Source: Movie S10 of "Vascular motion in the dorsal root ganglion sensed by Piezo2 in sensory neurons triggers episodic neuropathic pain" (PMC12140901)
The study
The authors image the DRG of living, anaesthetised mice after spared nerve injury (SNI: two of the three sciatic nerve branches tied and cut), a model of neuropathic pain. They test how drugs and mechanical stimuli acting on blood vessels relate to the firing of sensory neurons, including neighbouring neurons firing together.

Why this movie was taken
It belongs to the poking experiments. A blunt glass pipette (about 25 µm tip in vivo) on a micromanipulator is pressed on the L4 DRG. Here the site is the cellular area, which the text describes as away from larger vessels; the caption says a blood vessel within that area is poked. Sensory neurons express the calcium sensor GCaMP6s (green, brighter when calcium rises); blood vessels look dark. Single widefield view, 4x objective; typical rate in the study 1.25 to 1.67 frames per second. No clock or scale bar is visible in the frames supplied; exact poke times are not given.

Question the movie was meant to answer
How do DRG neurons in a nerve-injured mouse respond, if at all, when the cellular area is poked?

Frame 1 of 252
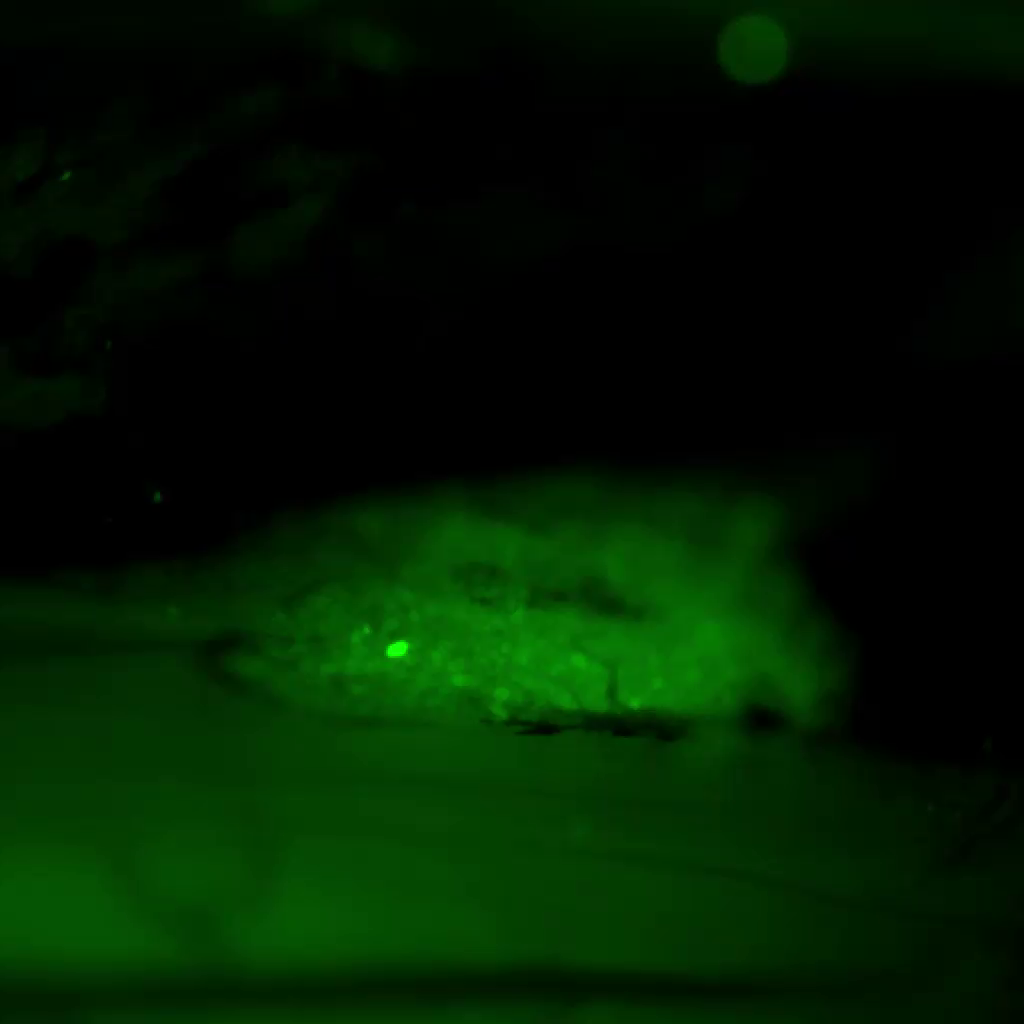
The L4 DRG holds the cell bodies of the sensory neurons serving the leg, packed in a cellular area, each wrapped by satellite glia and supplied by a dense capillary bed. Their axons run in bundles from the ganglion toward the periphery and the spinal cord. Normally spikes travel past these somata, and the calcium channels they open raise GCaMP6s fluorescence; the cell bodies themselves seldom start firing. In other work, nerve injury makes some of them fire spontaneously, strengthens coupling between neighbours through satellite glia, and brings sympathetic fibres and vessel changes into the ganglion. The poke asks whether local pressure on a small vessel among the somata can excite them, and whether one cell or a group responds.

At the start the ganglion is mostly quiet: the densely packed somata show only a dim, grainy baseline of GCaMP6s, with dark vessels or blood crossing and edging them. One neuron stands far above its neighbours, so its calcium is probably high. A single frame cannot say whether it is firing spontaneously, which would fit the injury, or is chronically calcium-loaded, damaged or strongly expressing the sensor; it also saturates the display, which would hide small changes. The cells touching it are not similarly bright, so no cluster is active now. A faint tapered band lies over the fibre band and points at the ganglion's narrow tip. It is probably the glass pipette waiting there, with no pressure evident yet.

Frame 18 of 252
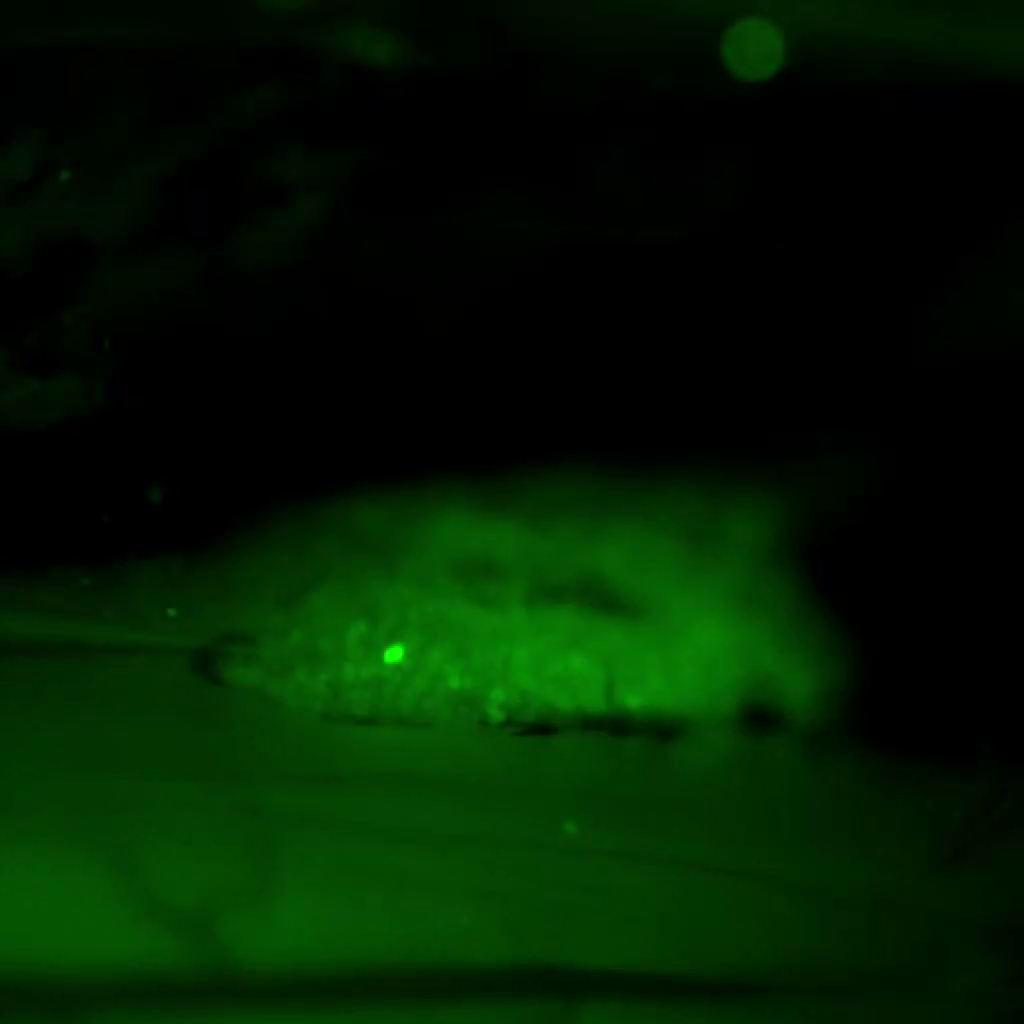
The pipette comes to bear on the ganglion's narrow tip, and no neuron has clearly answered yet. The tapered glass band over the fibre band sharpens and shifts, and over the last four frames or so (about 2.5 to 3 s at the study's usual rate) the cellular area, with its one bright neuron, moves slightly toward that tip and toward the nerve. The tissue is therefore probably being pressed or dragged, although animal movement could add to it.

The bright cell stays bright throughout the 10 to 14 s of this interval. GCaMP6s in a soma usually fades within seconds after a brief burst, so a single burst before the movie is now unlikely. The neuron is probably either firing repeatedly, as some injured afferents do, or holding chronically high calcium; strong sensor expression also remains possible. Its signal is at the display maximum whenever it is sharp, which hides smaller fluctuations.

Its persistent activity, if that is what it is, has not spread to the adjacent somata, so there is no sign of coupled firing so far. The ganglion blurs and then partly sharpens midway, so the loss and return of dim cells reflects focus, not calcium.

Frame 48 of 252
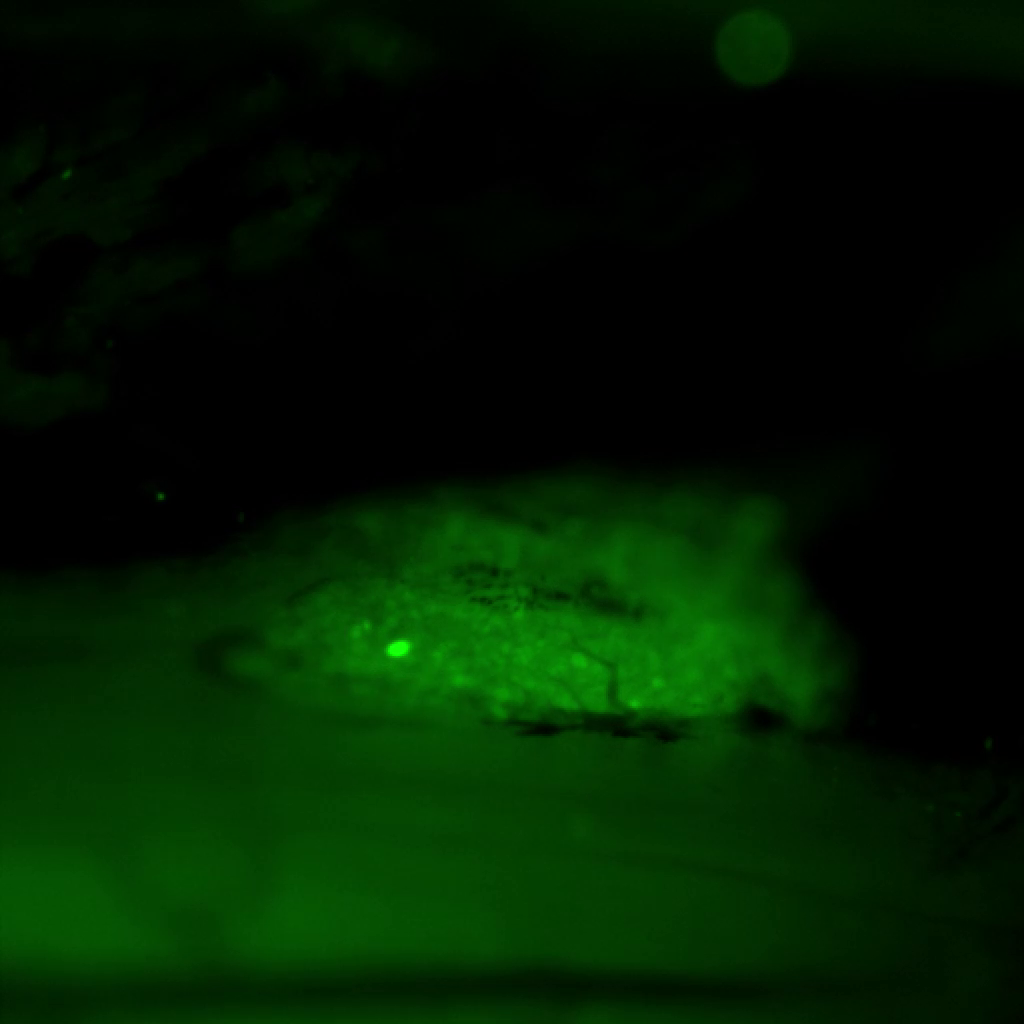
Several small neurons fire briefly while the pipette presses on the ganglion's narrow tip. One soma on the tip side of the persistently bright neuron brightens with two close peaks within about 5 s of the push, then fades within two or three frames (1 to 2 s at the study's usual rate). The cells around it stay equally sharp as it fades, so this is a falling calcium signal rather than lost focus. Its place and timing make it a candidate for a poke-evoked response.

Other cells do not follow the push. A soma near the dark vessel across the cellular area flashes for about three frames late in the hold, some 15 to 20 s after the tissue first moved, and another among the middle somata appears to brighten twice. Such scattered transients fit spontaneous firing after nerve injury; in other work, GCaMP6s resolves spontaneous transients of this kind in L4 neurons of inflamed mice [PMC11017743]. They do not form a cluster.

The hold lasts roughly 16 to 22 s. At the end the tapered glass band fades and the tissue slips back, probably because the pipette lifts. Somata along the nerve-side margin blur at that moment, so their dimming reflects depth.

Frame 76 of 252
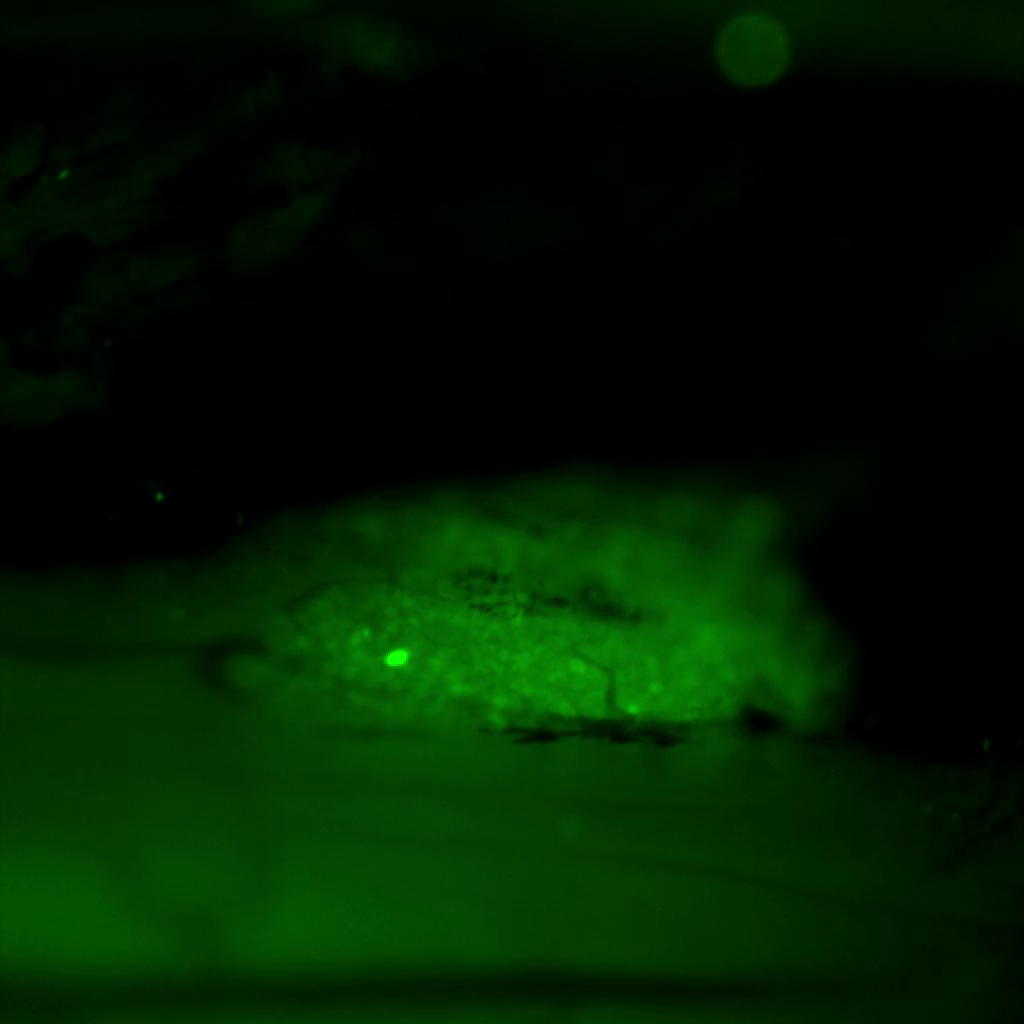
The ganglion rests without visible pressure for most of this interval, and a few neurons still fire on their own. The tapered glass band is absent and the cellular area holds still for roughly 13 to 17 s at the study's usual rate. In that time the soma near the dark vessel flashes once more for about three frames, and a small soma on the tip side of the persistently bright neuron brightens faintly toward the end. Firing without pressure supports spontaneous activity, as expected of some neurons after nerve injury, and the two cells do not fire together.

The pipette then returns at a new place, along the nerve-side edge of the narrow end. As its pale shaft appears, the cellular area is pushed toward the nerve, carrying the bright neuron with it, while dark lines deepen along that edge. This is probably a second poke.

A few somata beside the bright neuron look crisper as the tissue moves, probably because they enter focus. The bright neuron stays at the display maximum, so its high calcium predates this push, and a further rise would be hidden. No group of neighbours has joined it yet, though a delayed response remains possible.

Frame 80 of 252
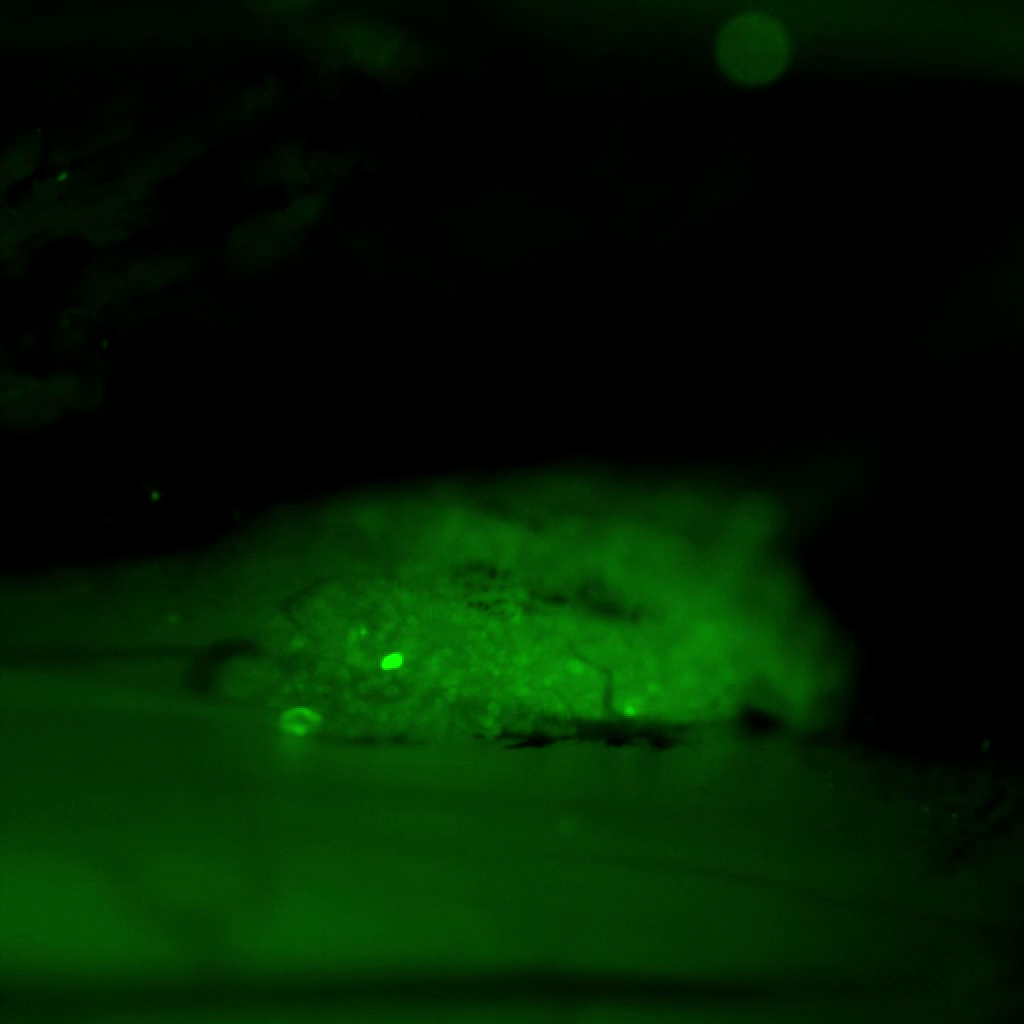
A neuron at the edge of the ganglion lights up where the pipette is pressing, which makes it the strongest candidate so far for a poke-evoked response. The pale glass shaft ends beside it, the cellular area is still being pushed toward the nerve, and the cell goes from invisible to faint to bright in two successive frames, about 1.2 to 1.6 s at the study's usual rate. The bright rim around a dimmer centre fits cytoplasmic GCaMP6s largely excluded from a nucleus, or a soma dented by the tip. It looks larger than the persistently bright neuron, as a flattened cell would.

Focus alone is a poor explanation, because the somata next to it sharpen without comparable brightening. Pressure could still have exposed a cell that was already bright beneath the edge, and light scattered by the glass could add to it.

If calcium is rising, the membrane may be opening stretch-activated channels, or it may be leaking after damage; a compressed neighbouring vessel could also signal to the cell, and coincidental spontaneous firing is possible. Only one cell responds, with no cluster around it. The crisper cells near the persistently bright neuron stay dim, supporting focus as their explanation.

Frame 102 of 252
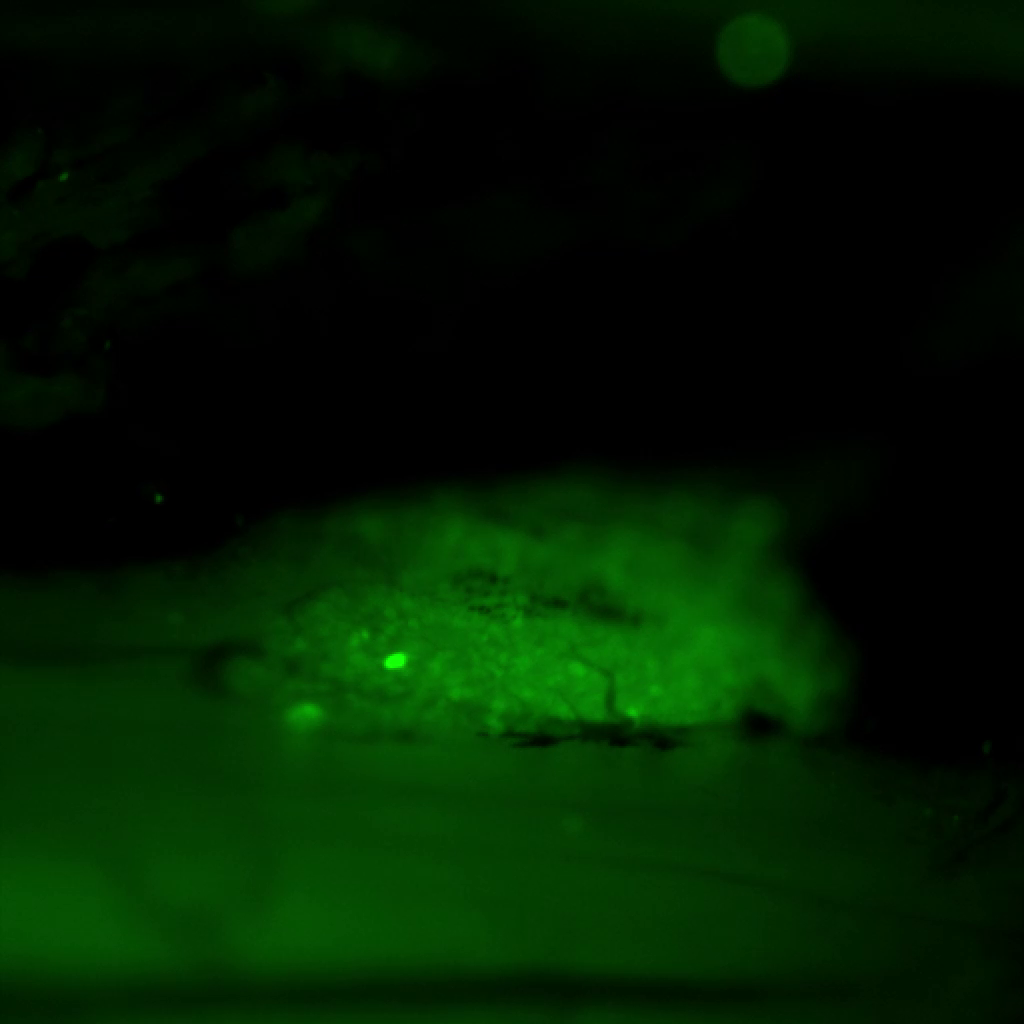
The edge neuron peaks just after the poke begins and then slowly loses signal while the pipette stays pressed against it. Over roughly 11 to 14 s at the study's usual rate its total light falls by about a third, yet it remains far above its neighbours. This is neither the quick decay of one brief burst nor a flat glass reflection. Slowing repetitive firing, or calcium being cleared after a membrane leak, would both fit; changing shape and depth may add to the decline.

Elsewhere the soma near the dark vessel flashes for about three frames while the tissue holds still, and the small soma on the tip side of the persistently bright neuron flickers weakly later. They are far apart and out of step, so this is probably background firing rather than a group recruited by the poke. The persistently bright neuron stays at the display maximum.

In the last two frames the tissue begins to relax back from the nerve, probably as the pipette lifts. The edge cell changes with it, its ring closing into a blurred cap that shifts toward the cellular area, as a soma released from the tip might do.

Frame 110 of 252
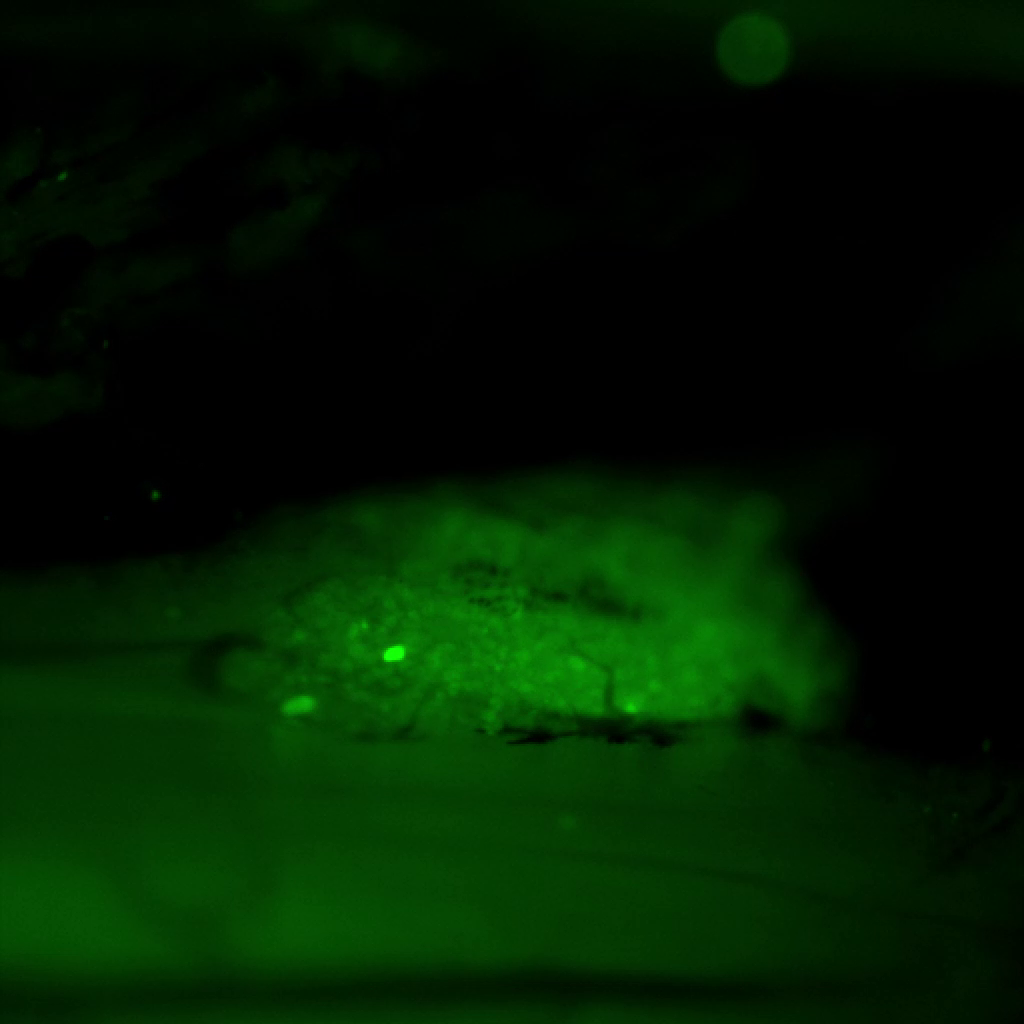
The edge neuron regains an ordinary soma shape as the pipette lets go, and its calcium signal stays high. For the first four or five frames (about 2.5 to 4 s at the study's usual rate) the cellular area relaxes back from the nerve, and the cell goes from a blurred cap to a compact oval resembling the persistently bright soma. The earlier ring was therefore probably this cell deformed, or showing its nucleus, under the tip; other structures around it were sharp then, so defocus is a less likely cause. Losing pressure has not switched the cell off, which favours prolonged firing or calcium loading over a response that exists only during contact.

The pipette then seems to press again. Its pale shaft returns beside the nerve-side edge, the cellular area is drawn toward the narrow tip, and dark vessels along that margin become crisp. The edge cell sharpens in the same frames, with no gain in total light, so this second push evokes no extra calcium that can be seen.

No other neuron clearly brightens with either movement. Two bright cells now stand apart, with no sign of recruitment of the somata between them.

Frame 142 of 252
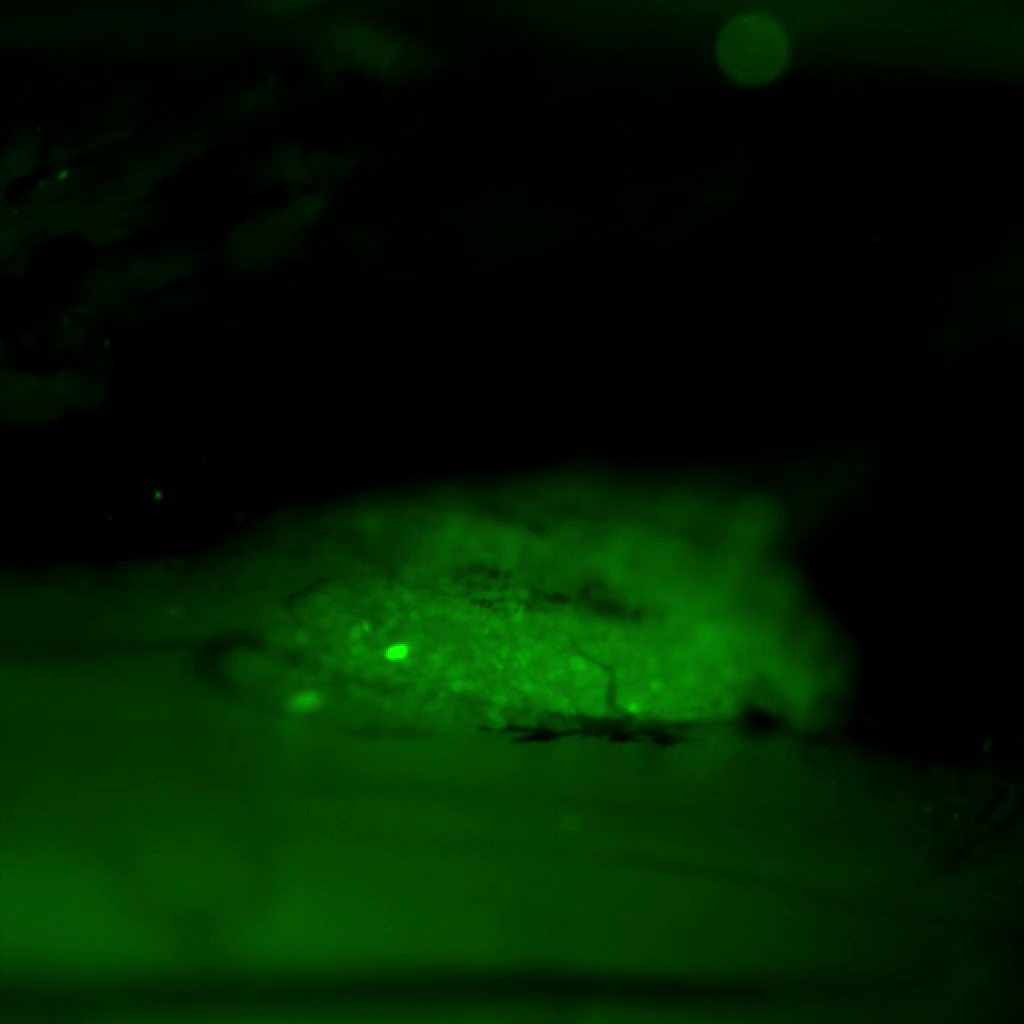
Two small neurons fire briefly late in this hold, while the edge cell keeps a steady high signal. For the first 10 to 13 s, at the study's usual rate, the pipette stays pressed at the nerve-side edge and the cellular area holds still. Near the end of that time a small soma on the tip side of the persistently bright neuron brightens for about four frames, and the distant soma near the dark vessel flashes at almost the same moment. The focus is steady, so these are calcium transients. They come long after the push began, so spontaneous firing explains them better than the poke, and one coincidence is weak evidence for coupling.

The tissue then shifts back over a few frames as the pipette's shaft fades, which looks like release. The edge cell becomes a softer, dimmer patch, but its total light is unchanged, so the signal is spread by defocus rather than lost. Its calcium state therefore survives the end of pressure.

The small tip-side soma brightens again weakly just after release. The persistently bright neuron stays high, and the somata between the two bright cells give no sign of a recruited group.

